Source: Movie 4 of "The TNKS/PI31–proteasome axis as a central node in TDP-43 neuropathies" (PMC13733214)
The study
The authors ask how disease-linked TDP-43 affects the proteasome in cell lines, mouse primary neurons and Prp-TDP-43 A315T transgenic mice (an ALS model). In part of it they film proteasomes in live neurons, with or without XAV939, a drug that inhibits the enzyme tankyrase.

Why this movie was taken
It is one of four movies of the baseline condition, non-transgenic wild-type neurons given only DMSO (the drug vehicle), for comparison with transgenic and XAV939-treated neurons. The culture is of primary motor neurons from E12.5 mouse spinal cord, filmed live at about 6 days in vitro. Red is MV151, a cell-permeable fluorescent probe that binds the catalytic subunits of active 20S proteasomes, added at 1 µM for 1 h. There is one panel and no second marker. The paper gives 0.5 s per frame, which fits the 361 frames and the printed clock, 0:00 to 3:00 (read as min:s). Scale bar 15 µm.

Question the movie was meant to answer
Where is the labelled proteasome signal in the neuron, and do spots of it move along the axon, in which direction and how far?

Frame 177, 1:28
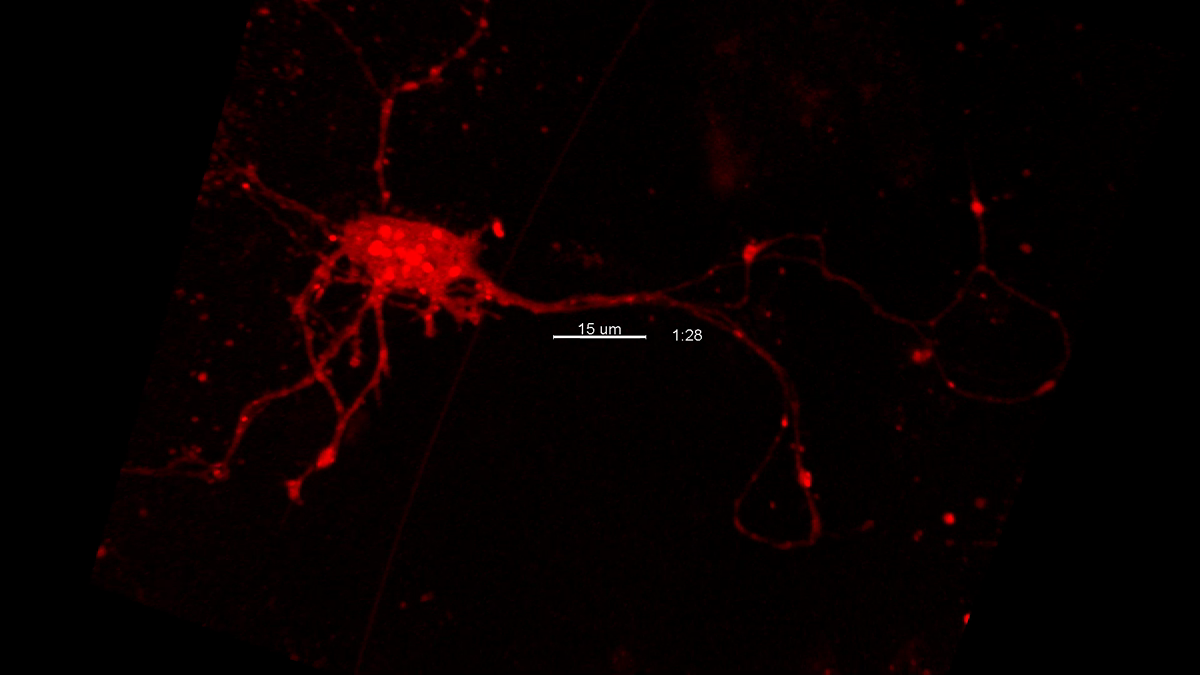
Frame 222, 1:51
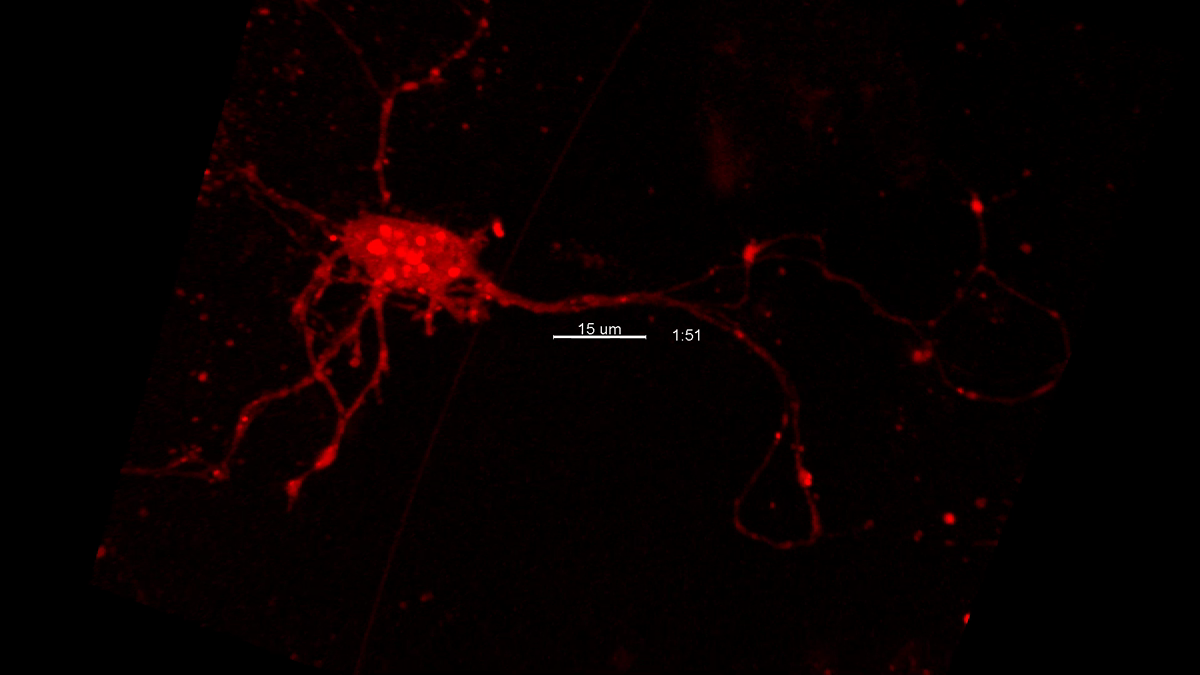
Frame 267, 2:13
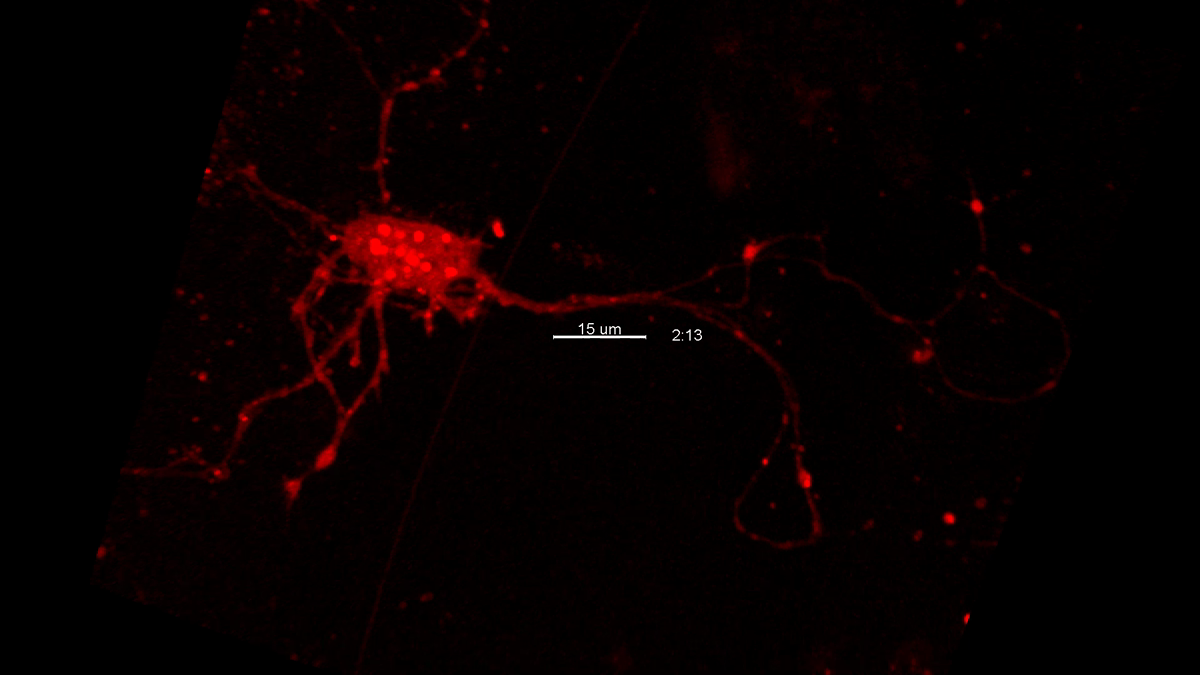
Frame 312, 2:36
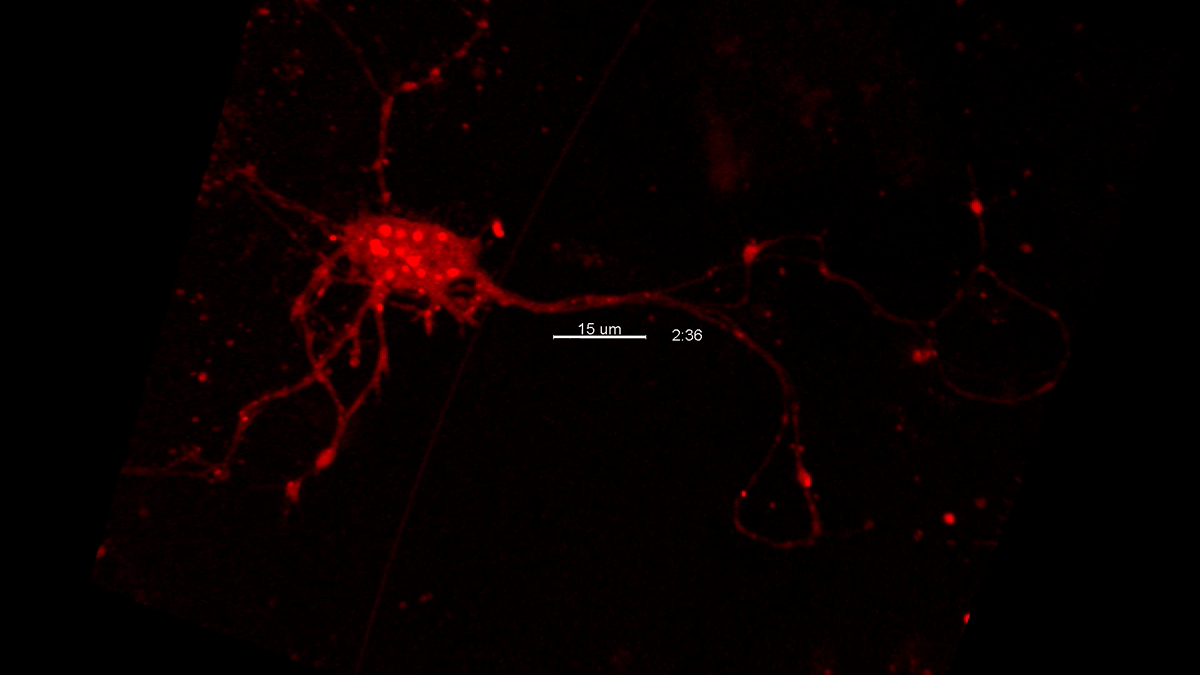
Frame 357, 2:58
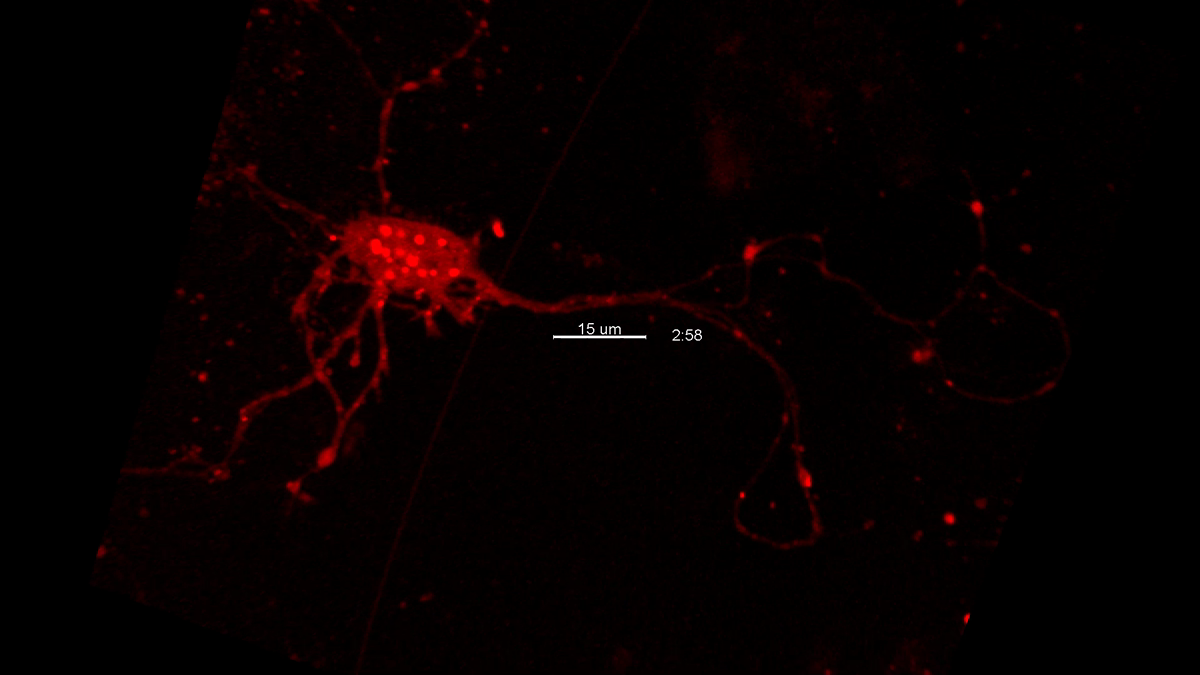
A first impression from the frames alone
A small spot moving out of the loop entrance meets an incoming cargo, seems to be carried back to the swelling, and later moves out again. Seen: a small spot slides 2–3 µm out from the entrance (to about 1:51) as the large cargo approaches from the other side. They merge at about 1:52, and one merged signal moves 8–9 µm to the entrance by 2:04. By 2:08 there are two spots: one stays at the swelling and one goes on along the upper branch. The spot left behind goes out along the lower side again at 2:45–2:54. Inference: if the small spot is the same object throughout, it changed direction on contact, was towed and was released, which would be hitchhiking or transient tethering between proteasome-bearing cargoes. Independent motors do not predict this. Alternatives are two parallel fibres whose spots only overlap, or an original spot lost from view and a new one resident at the swelling.

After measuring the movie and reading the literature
A labelled spot follows a passing cargo backwards
In one living mouse motor neuron, a small spot labelled by a proteasome probe had been creeping one way, met a larger labelled cargo coming the other way, moved back about 9 µm close behind it, was left behind, and later crept out again; most other meetings of spots in two sister movies showed no such thing.

The tests that would settle this cannot be run here: there is no second colour, no resolution of a link, and brightness bookkeeping came out against simple addition. What follows is one event in one wild-type neuron.

Seen. A compact MV151 spot, B, creeps outward 4.2 µm over 111 s with no real inward run. A broader cargo, A, travels round the whole loop and meets B head-on at frames 223-226. Straightened strips and two-component fits show A overtaking B at about frame 231. Both then go inward at 0.83 µm/s, B about 0.6 µm behind, close to the blur. After about 9 µm, A leaves along the trunk and a compact spot stays (frames 255-258). That spot fades beside the swelling, reappears, and moves outward to s 104. Narrow and broad widths before and after agree with B and A keeping their identities.

Against. The merged signal is about 75-80% of the sum, and A leaves with about a third less signal than it brought, more than the steadier static spots lost. A is itself composite. Fusion followed by fission, or exchange, is therefore a live rival. One spot reversing on its own at the right moment is another.

Frequency. I scored 12 encounters picked by eye in Movies 1 and 2: 8 show no carry, 1 ends with both stopped, 1 is unclear and 2 are carry-like. The best of these, in Movie 2, moves a dim spot back about 2.6 µm behind a bright cargo, but with a stall, a variable gap, a side lane and an earlier small reversal without contact. So 1 of 13 scored encounters, including the one reported, is clean, and at most 3 of 13 are carry-like. Meeting does not usually lead to towing. Movies 3 and 8 were opened but not scored, so nothing is said about transgenic or XAV939-treated neurons.

Inferred and untested. Physical coupling is my preferred cause for this event; a tether, shared motors, or a moving track are all possible. MV151 alone does not tell a proteasome particle from an organelle that carries labelled proteasomes.

Source and literature. The source paper scores direction and speed and, in the passages read and all six supplement pages viewed, does not mention encounters; its main figures were unavailable. Hitchhiking is established for RNA granules on lysosomes. What remains new is the head-on pick-up and release of a proteasome-probe spot. Two-colour imaging with a lysosome marker and photoconvertible proteasome subunits would decide.

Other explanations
(a) B reverses by its own motors and happens to go with A, about 18%. For: spots in Movie 2 reverse without contact, and most encounters do nothing. Against: start, speed and end all match A, and B shows no other reversal in this movie.
(b) Fusion then fission, or exchange of parts, about 17%. For: A splits in two at frames 120-124, loses about a third of its signal, and the outgoing and left-behind spots are similar in brightness. Against: widths stay distinct.
(c) Two unresolved parallel fibres: A and B lie within about 1 px across the process, but blur cross-contaminates this and a thin bundle is not excluded. It does not by itself explain B's inward run, so it folds into (a).
(d) Steric pushing: fits at most frames 225-230, when B is ahead; not afterwards.
(e) Drift, duplicate frames: rejected.
(f) B rides a microtubule or membrane tube moved with A: cannot be told from a tether.
(g) Spots are organelles carrying the probe rather than proteasome particles: compatible with all the motion and makes the finding more ordinary.

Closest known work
PMC6890474 (opened, passages): RNA granules hitchhike on lysosomes in neurons through annexin A11, with two-colour co-trafficking kymographs. Same: one axonal cargo carried by another. What is left as new: a MV151-labelled spot met head-on, taken against its previous direction, and released; without a second marker or a linker.
Abstracts only, not opened: PMC5176036 (fungal peroxisome motility depends on early endosomes), PMC11156585 (mRNA on lysosome-related vesicles), PMC4674899 (artificial tether on axonal endosomes).
Source paper, opened: PI31 as dynein adaptor for proteasomes, cited from its reference 31, which I did not find in open PMC. A recalled paper on membrane-dependent fast transport of proteasomes was not found and is only a lead; it may make this more ordinary.

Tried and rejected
Drift and duplicate frames: rejected. Single blob throughout: fits worse in most frames, not in all. Identity from brightness: failed, brightness is not conserved. Lateral separation into two fibres: no clear separation, but blur-limited. Towing as a usual outcome: rejected. Encounters picked by eye in Movies 1 and 2, scored by eye: no carry in Movie 1 at frames 104, 138, 150, 172, 303 and Movie 2 at frames 28, 118, 193 (some may be bounces rather than passes); Movie 2 frame 322 the two stop together; Movie 2 frame 288 unclear; carry-like in Movie 2 frames 72-85 and a paused spot in Movie 1 at frame about 176 that vanishes as a mover passes. Not a census. Movie 1's frame-104 pair used different lanes, so it is a weak control. My first version said static spots change by a few percent over the whole trunk comparison and called Movie 2 a clear repeat; both were too strong and are corrected.

